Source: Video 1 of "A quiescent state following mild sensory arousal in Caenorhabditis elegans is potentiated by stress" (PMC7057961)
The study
The authors expose worms to cellular stress such as ultraviolet light, house each one alone in a well of a multi-well device (WorMotel), deliver mild mechanical or light stimuli, and measure movement from differences between successive images. They ask how stress changes behavioural responses to stimuli.

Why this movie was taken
It is an example recording of one wild-type young adult about 4 h after 1000 J/m2 UV-C. The worm is on agar seeded with bacteria in a single well, in dark-field illumination with red LEDs; the image is grayscale, with no fluorescent marker. The device is mounted on a loudspeaker, which gives one 1 kHz substrate vibration lasting 1 s at t = 0. The printed clock is relative to the stimulus and runs from -30 s to 89 s; images were taken at 1 frame per second. Scale bar 1 mm. The device itself may shift slightly in the image during the vibration.

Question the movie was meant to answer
How does a UV-exposed worm move before, during and after a brief vibration, and does its movement change over time?

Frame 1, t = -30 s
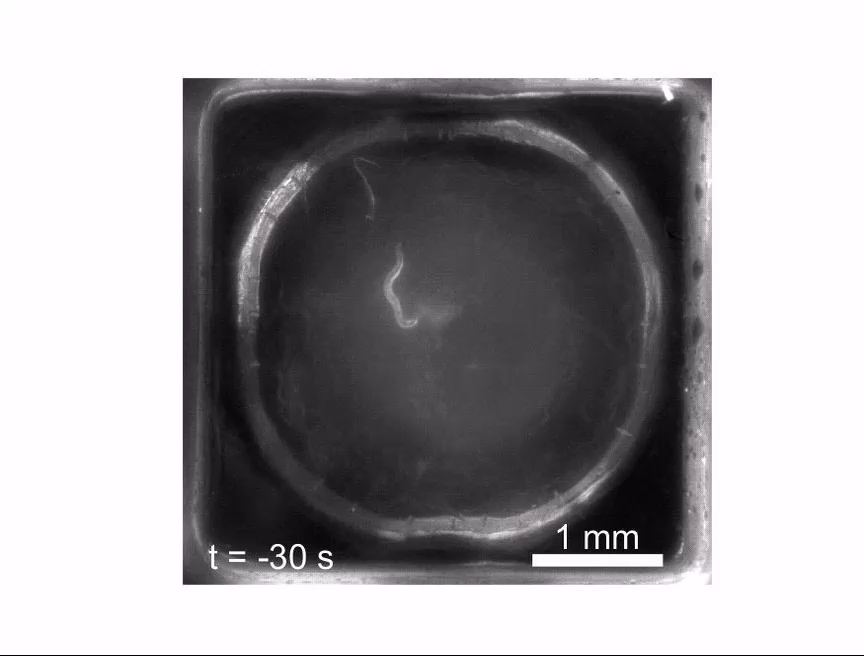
The system is one young adult *C. elegans* on a bacterial lawn, seen by light scattered from its body. It crawls when motor neurons contract dorsal and ventral body-wall muscles in alternation, sending bends along the body that push against the agar. Known touch receptor neurons sense substrate vibration through mechanically gated channels containing MEC-4, then act through command interneurons to trigger reversal or faster forward crawling.

UV-C damages DNA and other cell components. In other work, damaged tissue sheds EGF, which acts on the ALA and RIS neurons; their neuropeptides then suppress locomotion and feeding over the following hours, a state called stress-induced sleep [PMC13439695]. Sleep differs from paralysis in being reversible by a stimulus, so the vibration will test whether the sensory-to-motor pathway still works in this animal, and what the worm does afterwards.

Thirty seconds before the stimulus, the worm lies away from the well wall in a shallow S, with one end hooked beside a hazy patch that is probably bacteria. Head and tail cannot be told apart in this frame; which end bends on its own, and which leads during travel, will have to decide. The curves show the body is not straight and limp, but a single frame cannot distinguish crawling, pausing or sleep; the next frames must show whether it moves.

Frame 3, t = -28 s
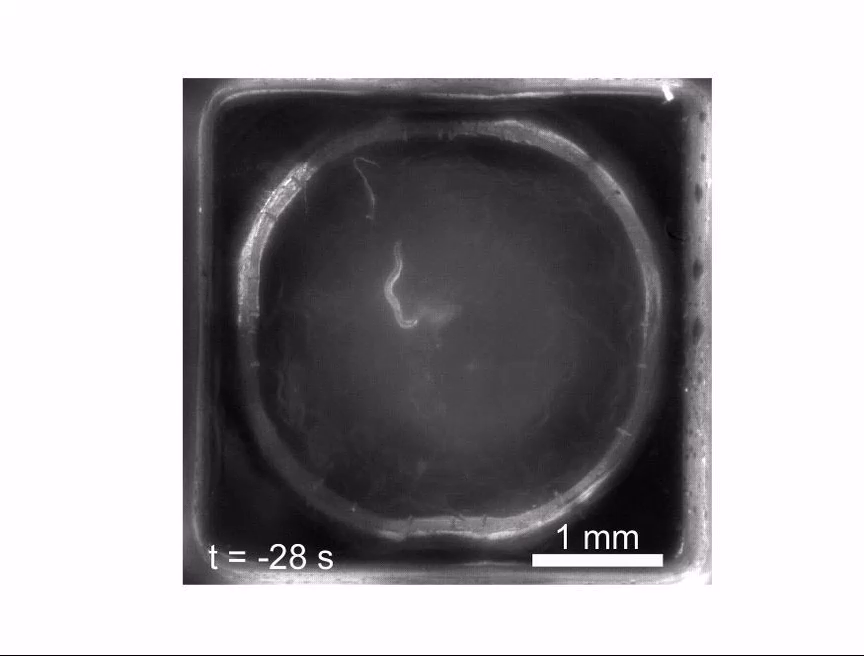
The worm is not crawling, but its front or rear third is not quite still: over these two seconds the bend behind the thinner, unhooked end shifts by about 0.03 mm, while the rest of the body and the hooked end beside the bacterial patch stay in place. An adult roaming on food typically covers about 0.1 mm or more each second, so its bends would have visibly travelled.

The motor circuit is therefore not sending propagating waves of contraction down the body-wall muscles, although muscles near one end are changing tension. Holding a curved posture does not require ongoing muscle activity, because friction and the water film on agar can keep a quiet body in the shape in which it stopped. Near-stillness fits ALA- and RIS-driven quiescence four hours after UV, but two seconds is also short enough for an ordinary pause while dwelling on food, and pharyngeal pumping cannot be resolved here. Continued stillness up to the vibration would make a brief pause less likely.

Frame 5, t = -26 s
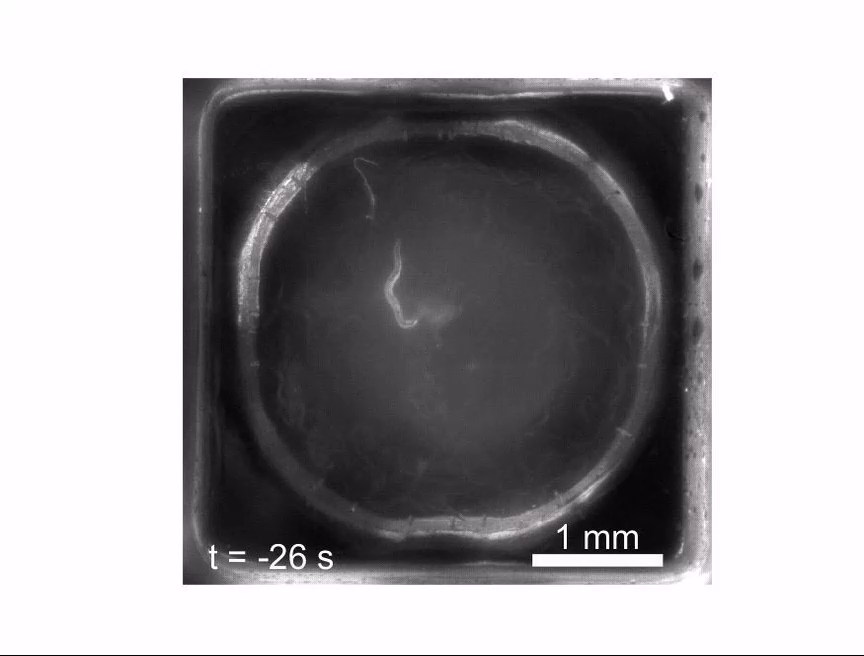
The small movement near the thinner end has stopped, so for these two seconds the worm is still along its whole length and its motor circuit produces no visible bending. The movie scores the animal "quiescent" at -27 s but not at -26 s, although the posture is unchanged in both seconds. A missing score is therefore not, on its own, evidence of movement.

Stillness of two seconds after a slight local bend shows activity that comes and goes, with the locomotor circuit as a whole not engaged. In other work, stress-induced sleep comes in bouts broken by brief movements, so this pattern fits partial ALA/RIS suppression, but a worm dwelling on food, or a generally weakened one, could look the same. The thinner end moved a moment ago while the hooked end did not; head muscles can bend independently of crawling, so the thinner end may be the head.

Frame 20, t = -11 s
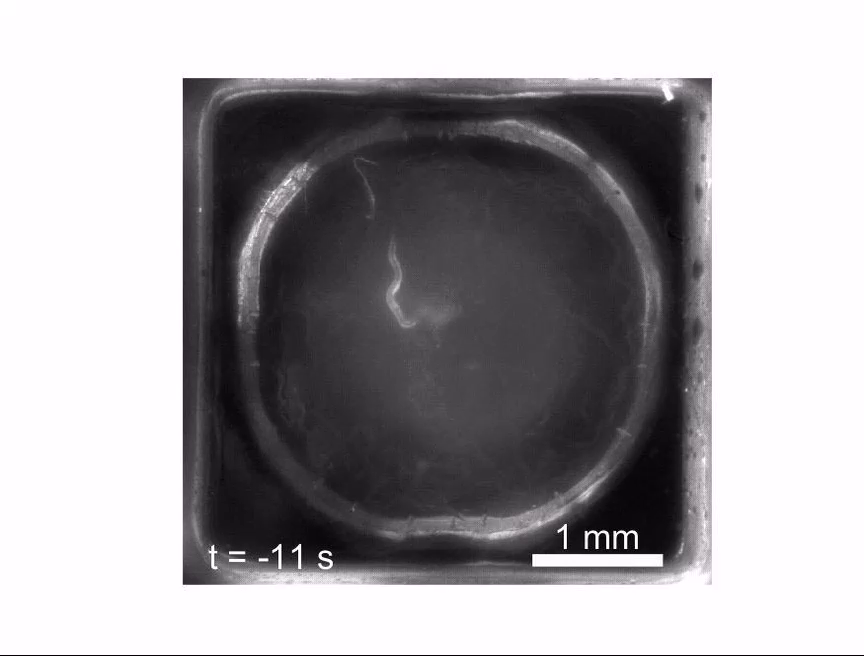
The worm is awake enough to move, but its locomotor circuit produces only slow, weak bending in short bouts. It moves at about -25 to -23, -19 to -18 and -15 to -12 s and is nearly still between. The thinner end swings from side to side, and the bend behind it shifts back and forth by about 0.05 mm: toward the hooked end, then away, then toward it again. The hooked end barely moves and the body gains almost no ground, whereas a roaming adult would have crossed a body length or more.

Because the shifts reach the midbody, motor neurons are coordinating contraction beyond the muscles of one end. Their alternating direction suggests weak switching between forward and backward drive. Side-to-side flexing of one tip is typical of head muscles, which makes the thinner end the likelier head. The worm is neither paralysed nor continuously asleep. Partial suppression by ALA and RIS would fit, as would dwelling on food or UV-induced weakness.

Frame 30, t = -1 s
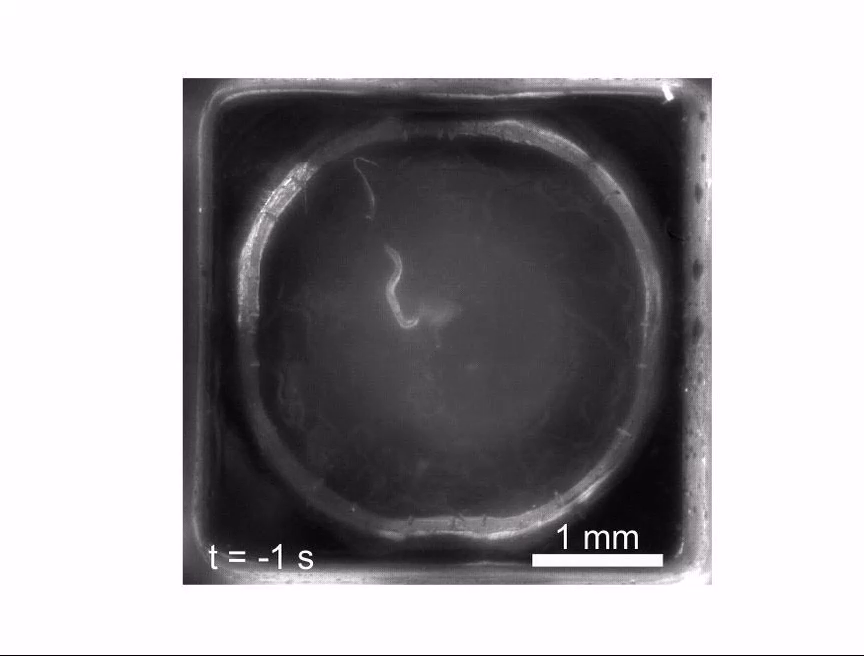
The worm is mostly still in these ten seconds, and its motor circuit makes only one brief, weak bend before the stimulus. Posture does not change for about five seconds; then, at about -4 to -3 s, the thinner end draws in slightly and swings aside, while the bend behind it shifts about 0.05 mm closer to that end and the hooked end slides slightly forward beside the bacterial patch. The last two seconds before the stimulus are still again.

The shift is opposite to the latest one, with the likely head pulled back and the hooked end pushed out, which would fit a very short backward shuffle. Small back-and-forth movements are common in worms dwelling on food, and would also fit partial ALA/RIS suppression or UV weakness. Since the body is still at -2 and -1 s, movement that starts with the vibration can be set against a quiet baseline, although the worm also starts brief movements on its own.

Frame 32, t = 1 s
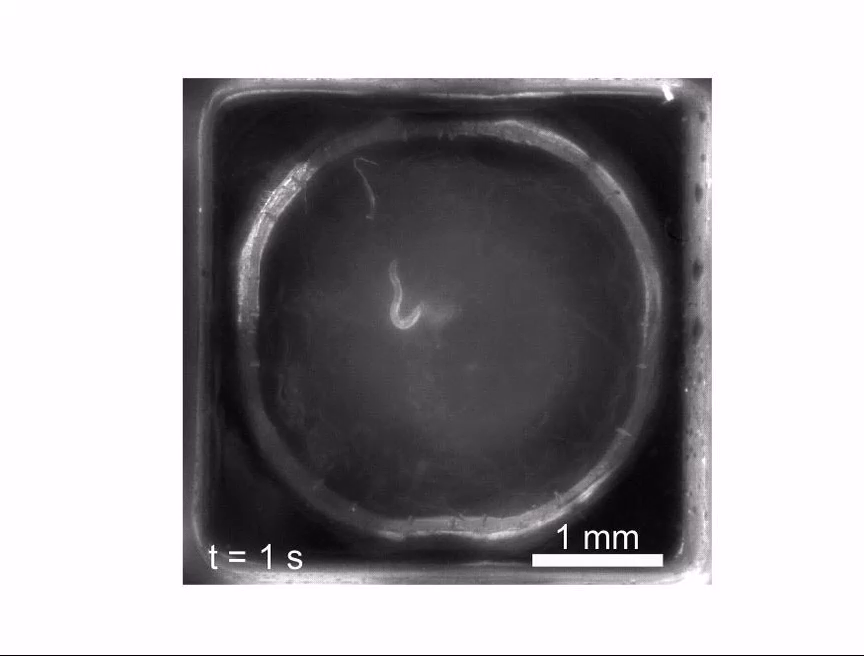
The vibration has probably reached the motor circuit: after two still seconds the worm bends along its whole length in the image at 0 s, and by 1 s it is sliding along its own track, hooked end first. A tiny shift of the well suggests the vibration is already on at 0 s, so this early movement need not be spontaneous. From 0 to 1 s the thinner end is pulled along by about 0.1 mm and the hooked end curls up beside the bacterial patch. The hook becomes a broad U as more of the body passes through the turn.

This points to motor neurons driving a propagating wave, so the body-wall muscles still work four hours after UV. In other work, vibration excites touch receptor neurons, which recruit backward (AVA, AVD) or forward (AVB, PVC) command interneurons, and more than 85% of adult tap responses are reversals [PMC3750945]. With the thinner end the likelier head, this would be a reversal; forward acceleration remains possible. Whether the movement lasts will show how strong the arousal is.

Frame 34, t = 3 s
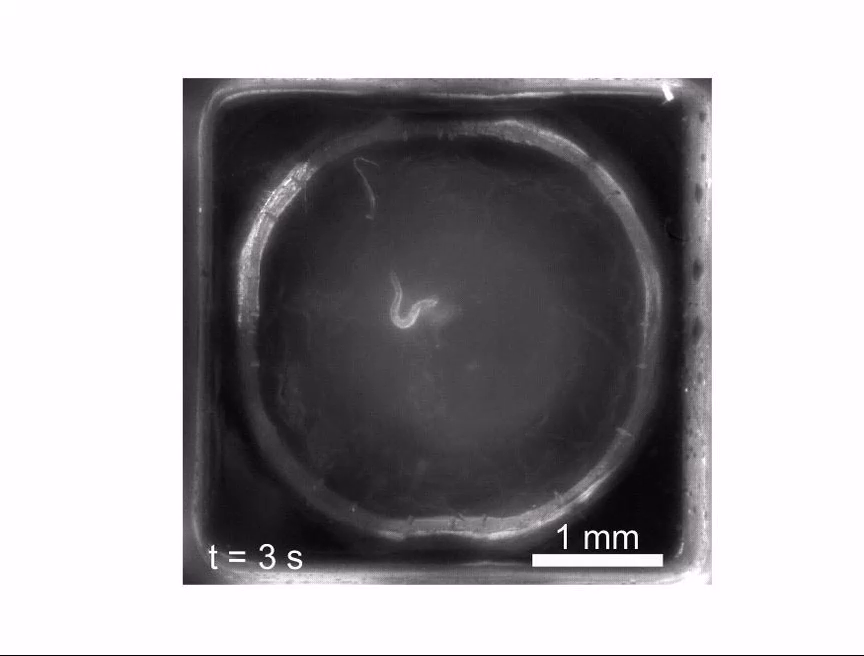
The worm keeps crawling after the vibration has ended, so its motor circuit is driving a propagating wave and not just twitching during the stimulus. The formerly hooked end leads by roughly 0.15 mm over two seconds, moving along the edge of the bacterial patch and bending the opposite way, while the thinner end is drawn about 0.1 mm along the track. The broad U stays nearly fixed on the agar as the body slides through it, so each segment contracts in turn as it reaches the bend, with little slipping.

The movement is modest and already slowing, from about 0.09 mm in the first of these seconds to about 0.05 mm in the second, so it is more than before the stimulus yet no vigorous escape. If the thinner, dimmer trailing end is the head, as its earlier swings suggest, this is a reversal driven through AVA and AVD. Forward crawling through AVB and PVC remains possible. Tap reversals usually last only seconds, so an early stop would fit.

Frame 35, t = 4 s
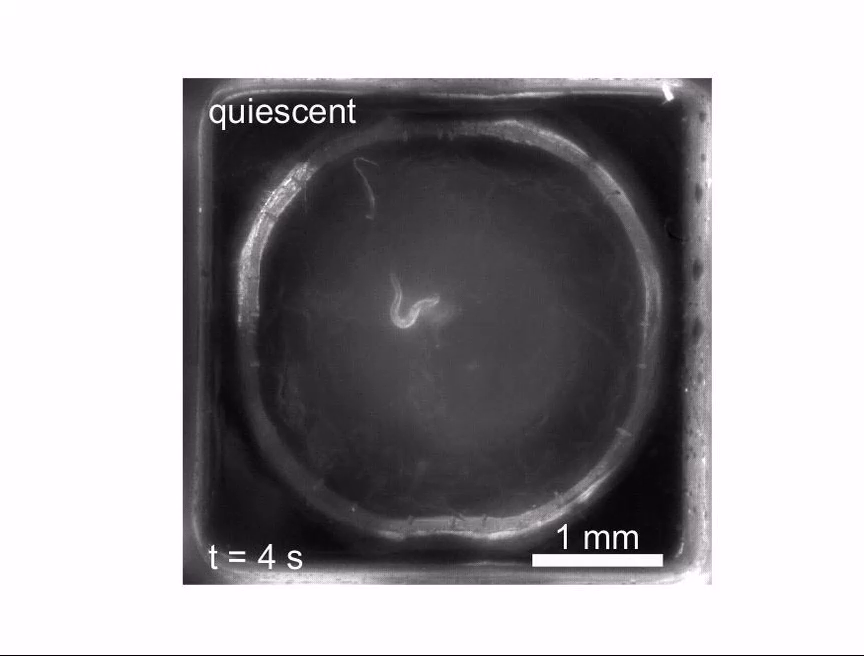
The worm is coming to a halt: its motor circuit is no longer sending a travelling wave down the body, only about three seconds after the vibration ended. The broad U and the thinner end stay in place on the agar, and the leading end at the bacterial patch shifts by only about 0.01 mm. The movie now scores the animal "quiescent". The U-shape is retained because the body stopped partway through its bend.

The arousal was therefore brief. In other work, taps leave awake worms crawling faster for up to two minutes after the initial reversal [PMC6162336], so an early halt could mean that sleep-promoting neurons such as ALA and RIS are cutting the response short. One nearly still second could equally be the pause that often ends a tap reversal. Prompt renewed crawling would favour a pause; lasting stillness would favour active suppression or fatigue.

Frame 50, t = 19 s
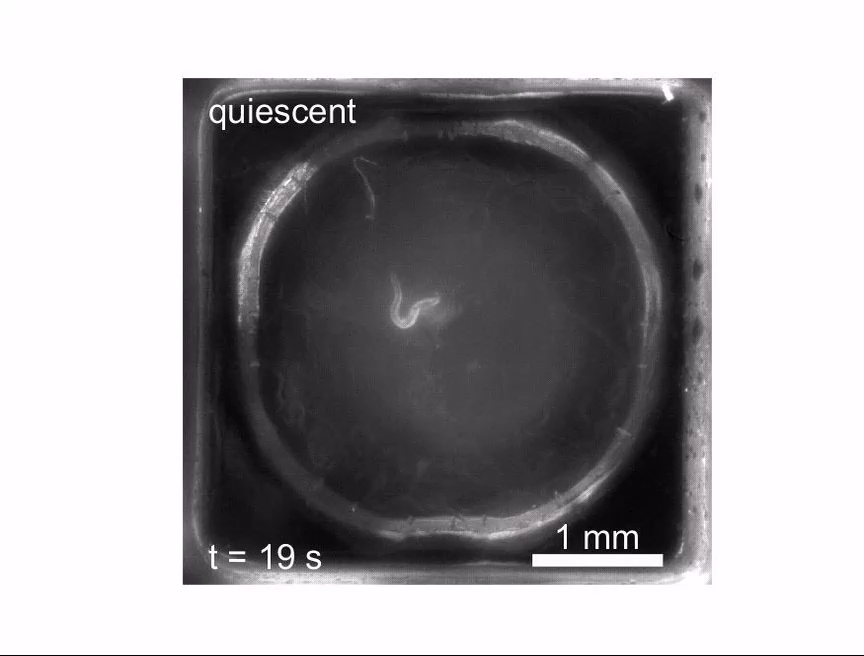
The worm stays quiescent for the whole 15 seconds, so the motor circuit has moved from a brief response into sustained suppression of movement. The U-bend and both ends keep their places on the agar, without the slow swings seen before the vibration, and the movie scores the animal "quiescent". This makes the short pause that ends a tap reversal an unlikely explanation.

The animal is now stiller than it was just before the stimulus, so arousal has not simply decayed back to baseline. One possibility is that the stimulus or the movement it evoked increased inhibitory drive, perhaps through neuropeptides from ALA or RIS acting on a circuit already biased toward sleep by UV. Muscle exhaustion seems less likely after so little crawling, but weakness from UV damage remains possible, and the stop could be a spontaneous quiescent bout that happened to follow the vibration. If the worm resumes moving without another stimulus, that would show the suppression is reversible.

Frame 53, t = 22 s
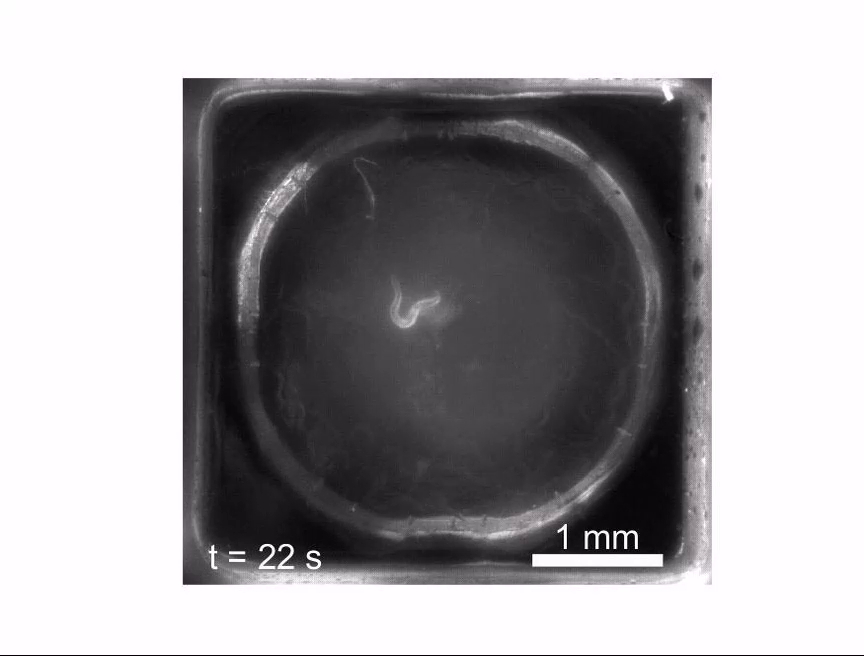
The worm has begun to creep, so the full stillness ends about 20 s after the vibration, although its motor circuit is not yet driving visible crawling. Up to 20 s nothing changes; then by 22 s the thinner end is drawn in by about 0.03 mm and the end at the bacterial patch moves on by a little less, while the U-bend stays fixed. The movie no longer scores the animal "quiescent" from 20 s through 22 s.

The two ends shift in the same direction along the track, as in the vibration response, so weak contraction is moving the body as a unit and not just flexing one tip. If the thinner end is the head, the drive is faintly backward. Speed is only about 0.01 to 0.02 mm each second, so this is far from full waking, and any ALA and RIS inhibition of locomotion is at most slightly lifted. It starts without another stimulus, which is a first sign that the quiet state is reversible.

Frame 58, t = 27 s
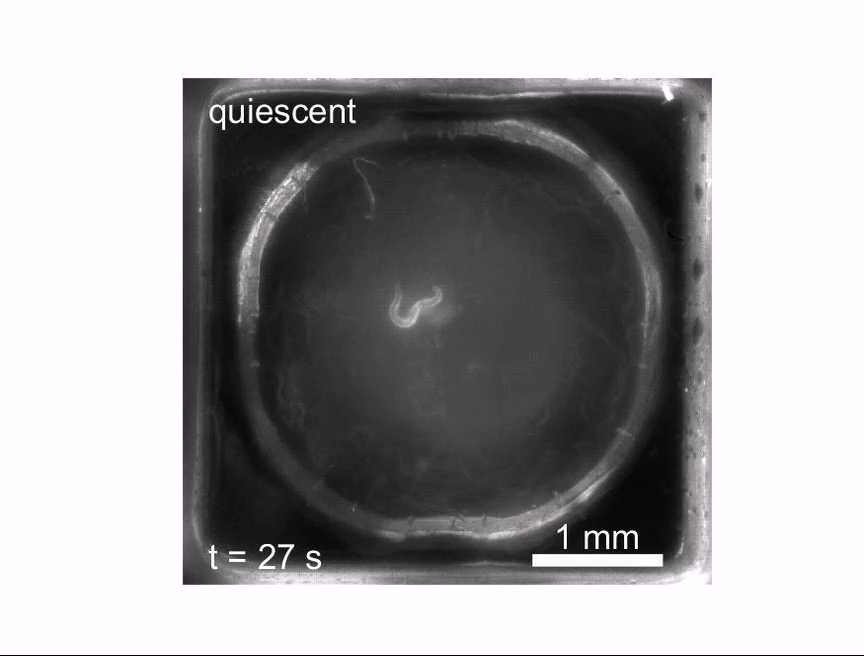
The worm keeps creeping without a second stimulus, so the suppression of its motor circuit is partial and reversible. Over these five seconds the end at the bacterial patch gradually curls to the other side, and the thinner end is drawn in by about 0.06 mm along its track, while the U-bend stays almost fixed on the agar. This is far slower than the movement just after the vibration. The "quiescent" score comes and goes each second although the slow movement is continuous, so it lies near the detection threshold.

The end at the patch leads and bends most, and the thinner end follows, in the same direction as the vibration response. With the thinner end as the likelier head, this would be weak backward drive, probably through AVA and AVD; the alternative, forward drive with the patch end as head, is not excluded. Fluctuating ALA/RIS inhibition would fit this slow restart, but so would dwelling on food or UV weakness.

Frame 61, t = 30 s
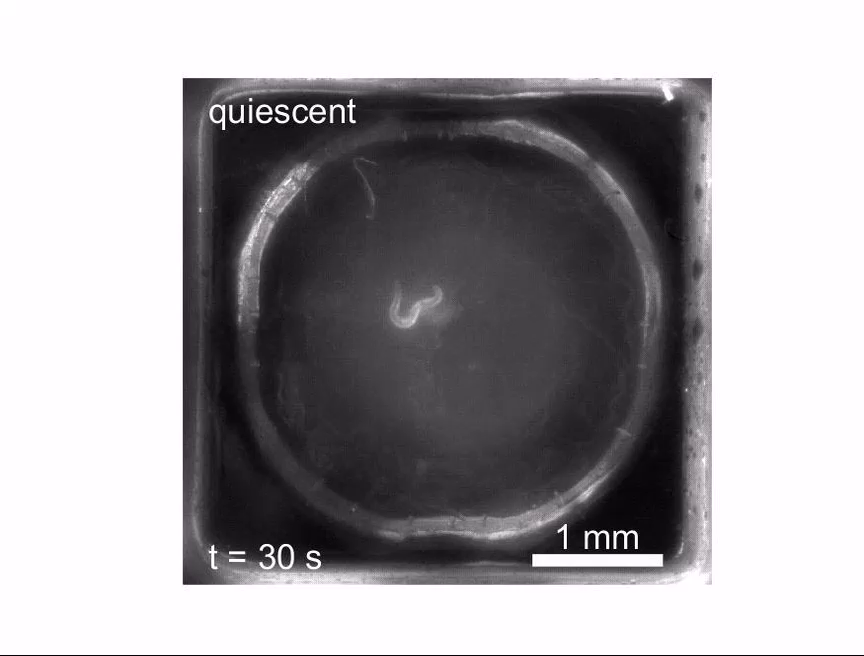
The worm has gone quiet again, so the weak movement of the preceding seconds did not build into crawling. From 27 to 30 s the U-bend, the thinner end and the curled end at the bacterial patch all keep their places, and the movie scores the animal "quiescent" at every second.

The motor circuit has produced a short, slow creep along the track and then fallen silent. That still shows the muscles can be activated between still periods, so the quiet is not paralysis. Inhibition by ALA and RIS that stays mostly in control, with brief lapses, would fit this pattern, as in the interrupted bouts known from stress-induced sleep. Three still seconds cannot exclude a pause while dwelling on food or UV weakness.

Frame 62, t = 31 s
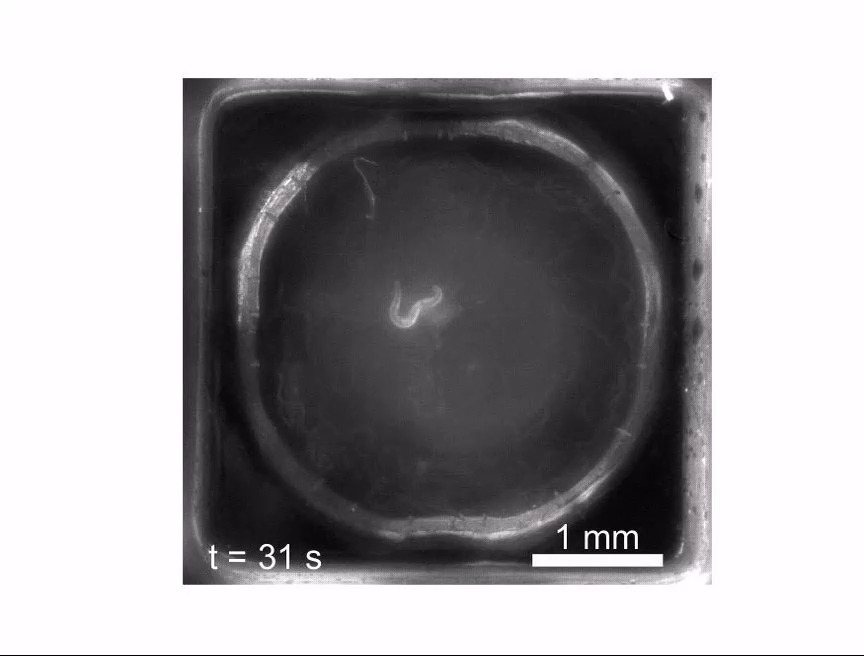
The worm did not visibly change over this second, so its motor circuit is still not sending a bend down the body. The U-bend, the thinner end and the curled end beside the bacterial patch keep their places and shape, yet the movie drops the "quiescent" score at 31 s.

Since the score comes from differences between successive images, its loss could mean a contraction too small to resolve here, perhaps in the head or body-wall muscles, or simply noise crossing the threshold. One unscored second is therefore not evidence of waking. If ALA and RIS are suppressing locomotion, that suppression still holds at the level of the whole body; dwelling on food or UV weakness would look the same. A swing of either end or a travelling bend in the next seconds would show that the score marked the start of real movement.

